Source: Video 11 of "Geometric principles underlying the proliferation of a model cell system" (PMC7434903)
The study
The authors grow wall-less Bacillus subtilis (L-forms), which can multiply without the usual FtsZ division machinery, in agarose microfluidic channels, and test how cell shape and DNA relate to growth, chromosome segregation and division.

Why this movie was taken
It belongs to the experiments in which L-forms (strain 4739) were given the DNA replication inhibitor HB-EMAu, in liquid culture and then in the device. Left panel: bright field; right panel: HU-GFP, a DNA-binding fusion that labels the nucleoids (chromosomal DNA), shown as white on black. The channels run vertically and open into gutters carrying flowing medium. They are of the narrow type (1 µm wide or less); the exact width for this movie is not given. Time-lapses were normally run at 32 °C. No clock or scale bar is visible in the frames supplied, and the frame interval is not stated for this movie. The treatment is taken from the movie number and main text; one figure legend also cites this number for an experiment without inhibitor.

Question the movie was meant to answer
When DNA replication is blocked, how do L-forms in narrow channels grow, do they divide, and how does any division relate to where the DNA lies?

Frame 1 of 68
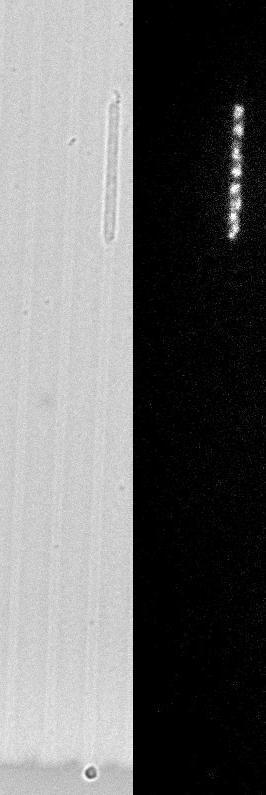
This L-form has no peptidoglycan wall, so only its membrane encloses the cytoplasm and the agarose channel gives it its shape: free L-forms are irregular or rounded, whereas this one is moulded into a long, even cylinder. L-forms multiply without FtsZ. In earlier work, excess membrane synthesis raised the surface-to-volume ratio until the cell deformed and split. Narrow confinement supplies much of that extra surface and also lines the chromosomes up in single file, where replication and segregation can spread them along the cell. HB-EMAu is known to block DNA polymerase III (PolC), so it should stop new chromosomes being made while growth may continue. The test is whether the cell still elongates and divides, and whether it splits where DNA is absent.

At the start, the cell already carries about eight or nine HU-GFP-labelled nucleoids in a row filling nearly its whole length. They are mostly distinct and fairly evenly spaced, but crowd together toward the end facing the gutter. So earlier rounds of replication and segregation worked well; one frame cannot show whether replication has now stopped, and the inhibitor itself is inferred. No clear constriction interrupts the cell outline, so the chain of nucleoids probably shares one cytoplasm. The round body at the gutter has no detectable HU-GFP and could be a DNA-free vesicle or debris.

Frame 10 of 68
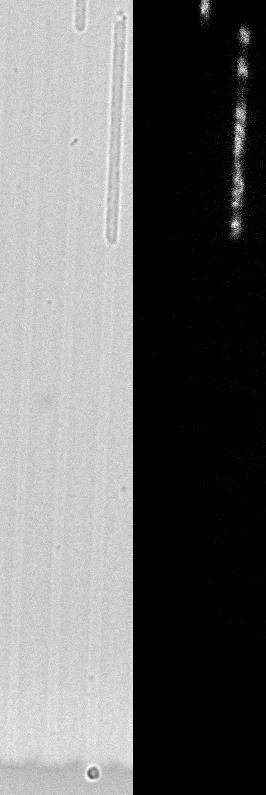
The L-form keeps making membrane and cytoplasm, lengthening steadily by about 60% with no visible change in width, as expected when the channel directs growth along one axis. Only the end away from the gutter advances. The other end stays put, perhaps held by friction or a narrower stretch of channel, so one-sided advance does not mean tip growth. The two outermost nucleoids, carried with the advancing end, move apart from each other, which fits new surface being added along the cell body.

The nucleoids do not clearly increase in number. A widening DNA-poor gap separates the leading pair from the rest, while HU-GFP in the middle changes from discrete foci to longer, partly merged stretches. Blocked replication could leave existing DNA to spread through a growing cytoplasm, but chromosomes still replicating could look similar. The gap shows no constriction, so low DNA alone has not yet triggered division. A second nucleoid-containing cell now extends toward the gutter in the neighbouring channel.

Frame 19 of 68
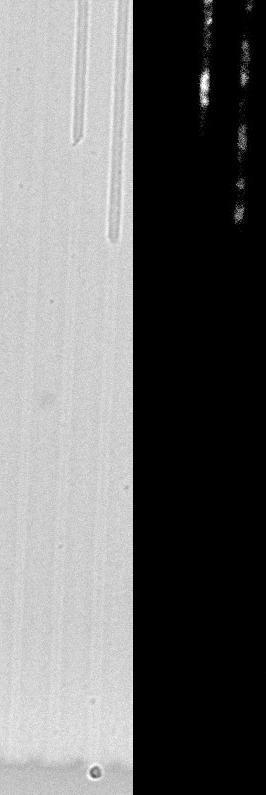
The L-form keeps growing while its DNA thins out along it, as expected if membrane and cytoplasm are added without matching chromosome synthesis. Its far end has left the field, so total length can't be measured, but the gutter-facing end remains fixed. The merged HU-GFP stretches have resolved into separate nucleoids with widening DNA-poor gaps, so they were probably several chromosomes lying close together; the labelled share of the visible cell falls from about four fifths to about half. This separation may be passive, as the intervening cytoplasm elongates, or may involve active segregation; neither requires new replication. The signal also dims, but image contrast shifts as the much brighter neighbour enters the field, so dilution and bleaching cannot be judged from it. The gaps still show no constriction, so one undivided cell remains the simplest reading.

The neighbouring L-form advances quickly, then stops at a particle in its channel, where its soft, wall-less tip becomes pointed. Its bright leading nucleoid travels with it but lags behind the tip, leaving a growing stretch of cytoplasm with only faint, diffuse HU-GFP. Its advance may combine elongation with sliding.

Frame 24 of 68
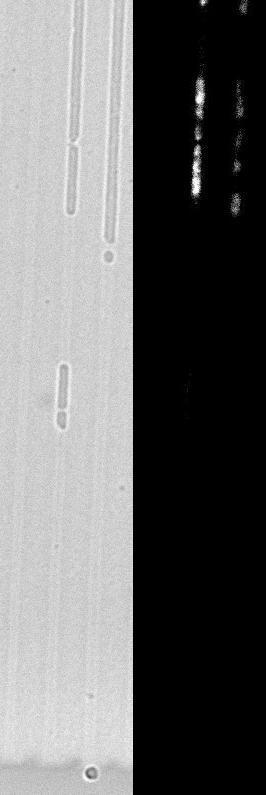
The neighbouring L-form now divides without replicated DNA at its tip: it sheds two pieces lacking nucleoids, first a short one, then a longer one. Both form at the point where its tip was stuck, so rather than simply stopping there, as I said earlier, the cell is probably squeezing through a local obstruction. A soft, wall-less membrane can be pinched there, so the channel may set the division site. The pieces carry only faint HU-GFP, probably unbound protein, and do not visibly lengthen. They travel along the channel, perhaps carried by displaced fluid, until the second meets the first.

As the DNA-poor tip is lost, the bright nucleoids catch up with the pinch point. The next segment carries DNA across it, with only a small HU-GFP gap at the constriction; whether this segment has separated is unclear.

The original cell also gains a round, DNA-free body beside its stationary end, probably budded from the DNA-poor tip. Its wide internal gaps remain unconstricted, so missing DNA may permit division but does not suffice to cause it.

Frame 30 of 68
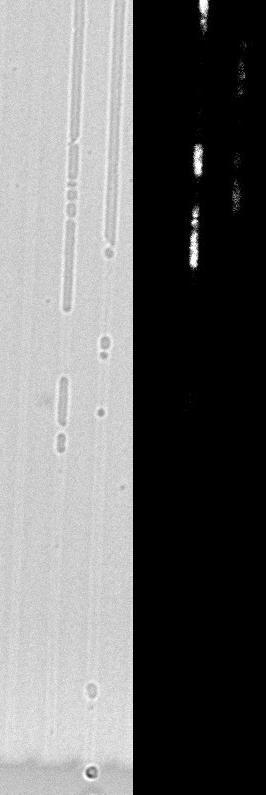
The neighbouring L-form now produces DNA-containing daughters as well as DNA-free ones. The nucleoid-bearing segment left unresolved earlier moves off, lengthening by about 30% while its nucleoids lag behind its tip. The membrane cleft at its rear lies inside the labelled stretch: HU-GFP dips there but stays above background, with DNA on both sides, and the small body behind keeps its own share. So the pinch probably trapped or cut a chromosome, unless it has not fully closed. The two small bodies that follow have almost no HU-GFP and come from the DNA-poor gap that opened between nucleoids. The next bright nucleoid then crosses the pinch in its own segment. Squeezing the membrane does not require new chromosomes, and DNA at the site need not keep it from pinching.

The original cell repeatedly buds small, DNA-free vesicles from its stationary end, and they drift toward the gutter. Its end does not retreat, so growth probably replaces the shed material, while the last nucleoid stays inside. Its HU-GFP fades, but so do the neighbour's faint DNA-free pieces, while the neighbour's nucleoids sit near the top of the display range; dilution, bleaching and image contrast cannot be separated. Its wide internal gaps, where not squeezed, still show no constriction.

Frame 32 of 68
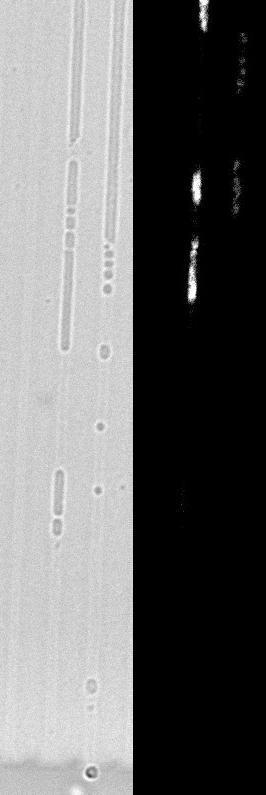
The neighbouring L-form completes another DNA-containing division at the obstruction. The segment holding the bright nucleoid, still touching the parent tip before, is now clearly detached. The membrane closed just behind this nucleoid, in the long DNA-poor stretch before the next one, so the daughter is mostly filled by HU-GFP while the parent again has a DNA-poor, pointed tip. The large leading daughter lengthens by roughly a tenth while moving, so it probably still grows; the DNA-free pieces ahead travel farther without lasting elongation, which points to transport, not growth.

The original cell sheds DNA-free vesicles faster: the single one at its fixed end becomes a row of about four similar beads plus a smaller bud. Its last nucleoid stays a short distance inside. Such regular beads suggest that membrane and cytoplasm from the growing cell are being extruded through a local narrowing and pinching off by a physical instability, though the narrowing is inferred. The unsqueezed internal DNA gap still shows no constriction.

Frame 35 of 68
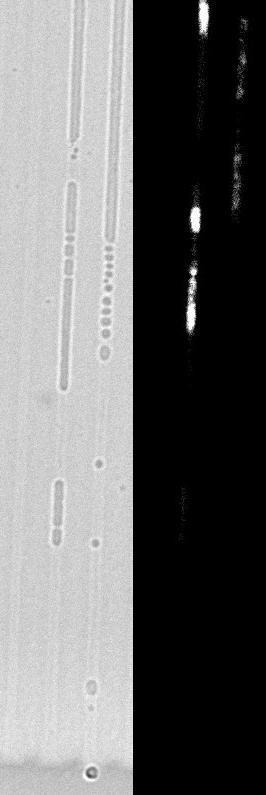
The original L-form now turns its continued growth into a steady stream of DNA-free vesicles. Its fixed end neither advances nor retreats, yet the row grows from about four beads to nine or ten, reaching the oval vesicle ahead. Fairly regular beads, with a tiny one between them, support physical breakup of an extruded membrane tube, which needs no chromosome cue. Its last nucleoid still stops short of the tip, and the DNA-poor gap farther inside stays unconstricted.

In the neighbouring channel, the newly freed daughter and the large leading daughter, both carrying DNA, each lengthen by roughly a tenth. The older DNA-free pair does not lengthen, suggesting that sustained growth depends on having a chromosome. The newer daughter's nucleoid shortens somewhat and lies toward the leading end, leaving a DNA-poor rear. Growth without nucleoid expansion or splitting fits blocked replication, though the interval is short. Its parent sheds only tiny vesicles from the pinched tip.

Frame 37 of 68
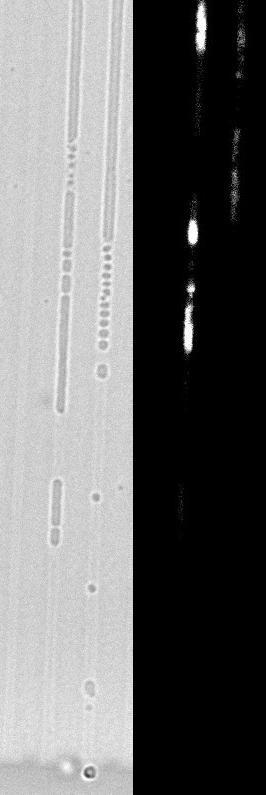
Both L-forms keep pinching off DNA-free material from fixed tips. The neighbouring parent's row of tiny vesicles grows from two or three to about five, nearly reaching the daughter ahead, while its next bright nucleoid moves closer to the unmoving pinch. That fits cytoplasm being fed through the obstruction. The original cell adds about two beads, both early, then none clearly, so shedding comes in bursts rather than the steady stream I described. Its chromosomes farther inside move away from the fixed end, widening the still unconstricted DNA gap.

Both larger DNA-containing daughters lengthen slightly, by roughly 5–10%, while the DNA-free pair again does not. In the leading daughter, the thin HU-GFP trail behind the bright nucleoid draws forward and merges with it, opening a clearer gap from the DNA in the small body behind. Probably chromosome stretched through the pinch is recoiling and compacting. This redistribution requires no replication, and the total labelled length does not increase.

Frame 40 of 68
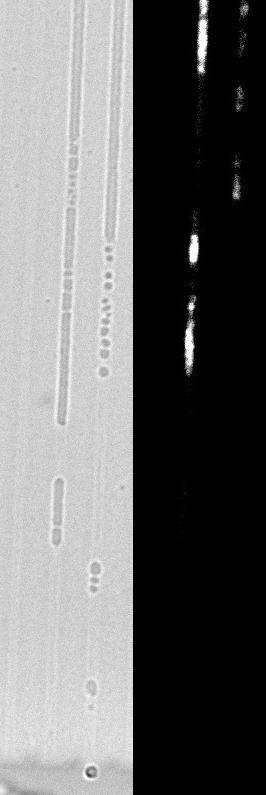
The original L-form stretches along its length without dividing inside. Its merged HU-GFP stretch near the fixed tip resolves into separate nucleoids; the farther one moves away from the tip more than the nearer, which shortens and brightens. That gradient suggests new membrane and cytoplasm are added along the body, spreading existing chromosomes, while the nearer one probably compacts; no replication is needed. The DNA gaps stay unconstricted. Shedding pauses: no clear new bead appears, and those already formed drift apart, the oval vesicle running ahead to join two small ones.

The neighbouring parent still feeds through its pinch, now shedding larger DNA-free pieces behind its tiny vesicles. Its bright nucleoid advances toward the pinch while the chain ahead moves forward, both faster at first, so extruded material is probably pushing the daughters. The leading daughter does not lengthen and the rear one gains only about 5%, weakening my link between having a chromosome and sustained growth. Faint HU-GFP again bridges the leading daughter's nucleoid and the small body behind, so the recoil I proposed is doubtful.

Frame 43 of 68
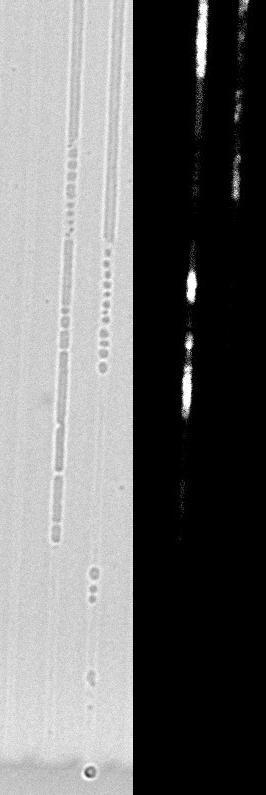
The large leading daughter begins to pinch in the DNA-poor region ahead of its nucleoid. The notch stays at one place in the channel as the cell slides forward, so the piece beyond it grows from a tip to a sizeable segment. The same spot briefly indented the long DNA-free piece when it passed around frame 31. That points to a second local narrowing squeezing the soft membrane rather than a chromosome-set division site. The cleft lies just ahead of the bright nucleoid; complete closure is not resolved. The front reaches the DNA-free pair, which has barely moved.

The chain advances slowly, then faster, while the parent adds DNA-free vesicles behind it, supporting pushing by extruded material. Both DNA-containing daughters lengthen by nearly a tenth, so growth has not stopped, and HU-GFP still bridges the leading daughter and the small body.

The original L-form sheds no net beads. DNA in its nearest internal gap spreads back toward the fixed tip, so the separation I attributed to stretching is partly reversible, and probably includes nucleoid rearrangement.

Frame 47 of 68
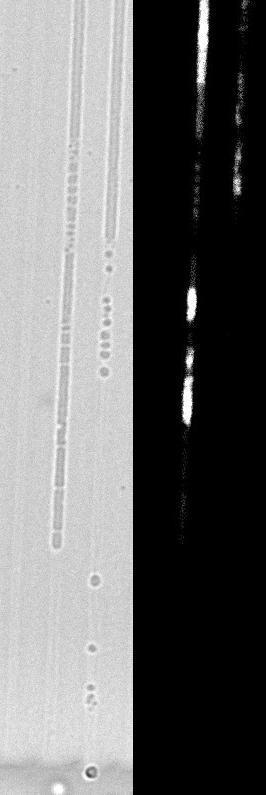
The leading daughter divides off its DNA-poor front early in the interval, then feeds a short new tip past the same notch without cutting it off. The freed segment carries only faint HU-GFP and leaves a clear cleft behind it, while the notch stays at one place in the channel. This strengthens the case for a local narrowing as the division site. The daughter's bright nucleoid advances almost to the notch but has not crossed it, so the remaining body becomes shorter and more fully occupied by DNA.

The parent's bright nucleoid and the chain ahead of it creep toward the gutter, pressing on the stalled DNA-free pair, whose front hardly moves. Caught between, the freed segment and the larger piece of the pair each shorten by about a sixth, so these wall-less bodies yield to pushing and their length alone does not report growth. The rear daughter lengthens by roughly 5%, yet its nucleoid, briefly two-lobed, returns to one compact mass: lengthening without lasting chromosome separation.

The original L-form makes no clear new beads. Tiny vesicles disappear from its row, by fusion or lysis, while others drift gutterward. Its DNA spreads farther into the unconstricted internal gap, supporting rearrangement of existing chromosomes.

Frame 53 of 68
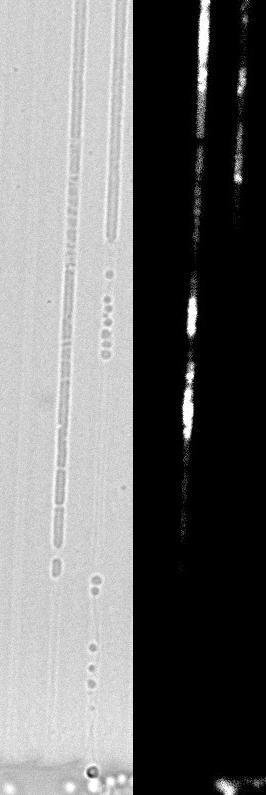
The leading daughter pushes chromosome through the second narrowing. Its bright nucleoid, held just behind the notch before, sends a tapered tip past it early on, then slows. HU-GFP remains continuous across the notch, so the squeezed membrane has probably not closed on the DNA. Because the piece beyond is no longer DNA-free, division here depends on what happens to occupy the narrowing.

The whole chain surges, throwing its front vesicle ahead, then nearly stalls. The parent's main nucleoid also edges forward, and the dimmer HU-GFP ahead of it brightens up to a sharp edge at the pinch. This may be loosely spread DNA or unbound protein. The parent's newest shed material looks less beaded, perhaps longer DNA-poor segments.

In the original L-form, the last nucleoid steadily retreats from the fixed tip while a farther focus barely moves. Uniform elongation would spread them, so the DNA is probably rearranging or contracting. The lengthened DNA-free end adds no clear beads, though the outermost large vesicle breaks away and drifts gutterward.

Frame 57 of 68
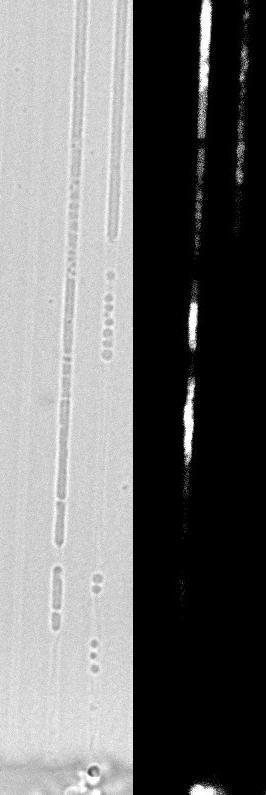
The leading daughter pushes much more of its chromosome through the second narrowing without visibly dividing. Its bright nucleoid now extends well beyond the notch, which stays at one place in the channel while looking shallower, and HU-GFP remains continuous. Squeezing alone therefore doesn't ensure division; DNA in the narrowing, or a weaker squeeze, may keep the neck open. The DNA-free piece farther ahead is briefly indented while passing another spot, then looks whole, so incomplete pinches can relax.

The chain pauses, then advances, throwing its front vesicle ahead again. Both DNA-containing daughters lengthen by about a tenth, and the leading one's labelled DNA by a similar fraction, consistent with growth or stretching of existing chromosome. The nearest DNA-free segment lengthens by about a fifth while narrowing slightly. It only returns toward the length it had when cut off, so this is probably release from compression, not growth.

The original L-form sheds no clear beads. Its last nucleoid stops retreating and its compact focus becomes diffuse, while DNA farther inside spreads away from the tip, so its DNA is still rearranging.

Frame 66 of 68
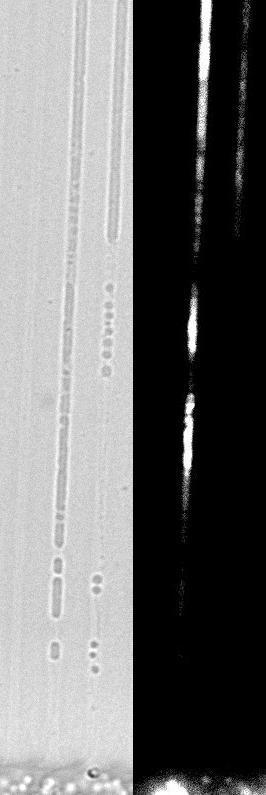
The chain now fragments at a further site: the DNA-free segment ahead of the leading daughter, its tip held at the same place throughout, abruptly sheds a short piece late in the interval, and a tiny body appears at its rear. Together these pieces match the earlier length, so the wall-less membrane is dividing existing material without growth or a chromosome, probably at a third narrowing; the DNA-free pair had stalled at this same spot. Farther ahead, the small front piece separates from its partner and moves toward the gutter.

The leading daughter advances without clearly lengthening, and most of its chromosome has now passed the second narrowing. Only a short rounded rear remains behind the notch. The waist in HU-GFP just behind it falls at the older cleft between this daughter and the DNA-containing small body, now carried up to the notch, so it is not a new division through DNA. The rear daughter lengthens by about 7%. Behind it, the parent's HU-GFP moves forward and the sharp edge at the first pinch fades as signal beyond it brightens, probably DNA being fed through.

The original L-form adds no clear beads; its foci blur into a more even stretch, fitting continued rearrangement of unreplicated DNA.

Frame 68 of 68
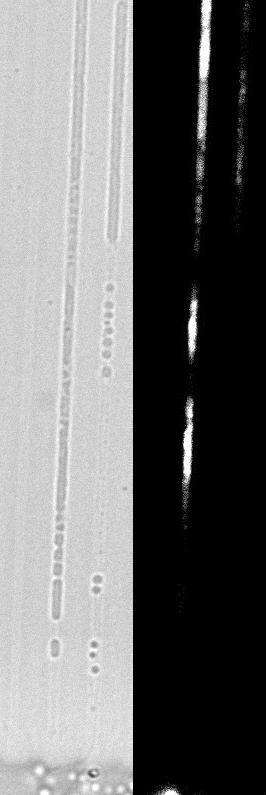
The DNA-free region ahead of the leading daughter abruptly breaks up at the end of the movie. After little change at first, its pointed segment splits into about three short bodies, which with the tiny and short pieces already beside it make a row of about five filling the gap to the next long piece. DNA-poor material from the daughter's front may contribute, and closure of every neck isn't resolved. The pieces farther ahead barely move or lengthen, so a physical instability of wall-less membrane, perhaps triggered by local squeezing, fits better than growth or a chromosome cue.

The leading daughter's HU-GFP edges forward through the second narrowing. The waist behind it deepens where the old cleft with the small body reaches the notch, while signal across the notch itself continues, so a new division through DNA is not shown. The original L-form adds no clear beads and its internal gaps stay unconstricted.

Overall, the L-forms elongated and shed mostly DNA-free pieces without evident chromosome multiplication. Division followed local squeezing, usually where DNA was sparse. In an untreated narrow-channel movie of the same strain (Supplementary Movie 4), nucleoids multiply and keep a lengthening cell filled. That contrast supports blocked replication here, though it is one comparison without a direct measure of replication.

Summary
These wall-less L-forms have only a membrane to hold them, so the channel moulds them into cylinders and directs growth along one axis. The original cell starts with eight or nine HU-GFP nucleoids (frame 1) and lengthens about 60% by frame 10 before leaving the field. Its nucleoids do not clearly multiply: the labelled share of the visible cell falls to about half by frames 19–23, and the DNA later compacts, then blurs. Its fixed tip sheds DNA-free vesicles from about frame 22, forming a bead row by frames 32–37, then adds no clear beads.

The neighbouring cell pushes through a probable obstruction. It sheds DNA-free pieces by frame 24 and DNA-containing daughters by frames 30–32. A second fixed notch cuts a DNA-free segment off the leading daughter (by frame 44). Its chromosome then enters the notch without resolved division there (frames 48–68), while DNA-free material ahead breaks into short bodies (frames 64–68). Extruded material probably pushes the chain: DNA-free pieces shorten when pressed (frames 44–53) and lengthen when released (frame 57), so neither advance nor length is all growth. Membrane mechanics can therefore divide these cells without evident new chromosomes.

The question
The movie answers partly. Treated L-forms elongate (frames 1–10), with smaller, intermittent lengthening in the DNA-containing daughters (frames 30–66), and they divide. Most products lack nucleoids (frames 20–47 and 64–68), but two DNA-containing daughters also separate (frames 30 and 32). The second is freed by closure in a DNA-poor stretch. The cleft behind the first lies inside labelled DNA and leaves HU-GFP on both sides (frames 28–30), so a chromosome was probably trapped or cut there, if the neck closed. Where chromosome fills the second narrowing, division is not resolved (frames 48–68). Yet the original cell's wide internal gaps stay unconstricted, so absence of DNA favours division without being sufficient; local squeezing appears to set the sites. In an untreated narrow-channel movie of the same strain (Supplementary Movie 4), nucleoids multiply and fill over 95% of the tracked stretch through its first 13 frames. This supports blocked replication here, but it is one comparison, replication is not measured, and one legend leaves the treatment uncertain.

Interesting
1. Fairly regular vesicles form at fixed tips (frames 32–37). A membrane tube extruded through a narrowing may break up by a Rayleigh–Plateau-like instability. I am moderately sure of a physical cause, but the narrowing is inferred. Channels with constrictions of known width and membrane dyes could test whether bead size follows tube width.

2. Chromosome in a narrowing may keep the neck open: the second notch cuts a DNA-free segment but not the nucleoid-filled body (frames 44–68). The study's legend to Supplementary Movie 7 suggests the same for wide channels. But the first pinch left a cleft within labelled DNA (frames 28–30), so any protection is incomplete. My confidence is low to moderate, because necks are barely resolved. Anucleate and nucleated L-forms could be compared in identical constrictions, with photobleaching to test whether cytoplasm stays connected.

3. The original cell's last nucleoid does not simply fade: it dims by frames 29–31, contracts and brightens by frames 43–53, then spreads and dims again (frames 53–68), while shedding stops. Irreversible bleaching or dilution alone cannot explain the recovery. Reversible compaction is likely, but image contrast varies, so brightness is a weak guide. A DNA dye, replisome marker and membrane-potential dye at fixed exposure and display could separate these.

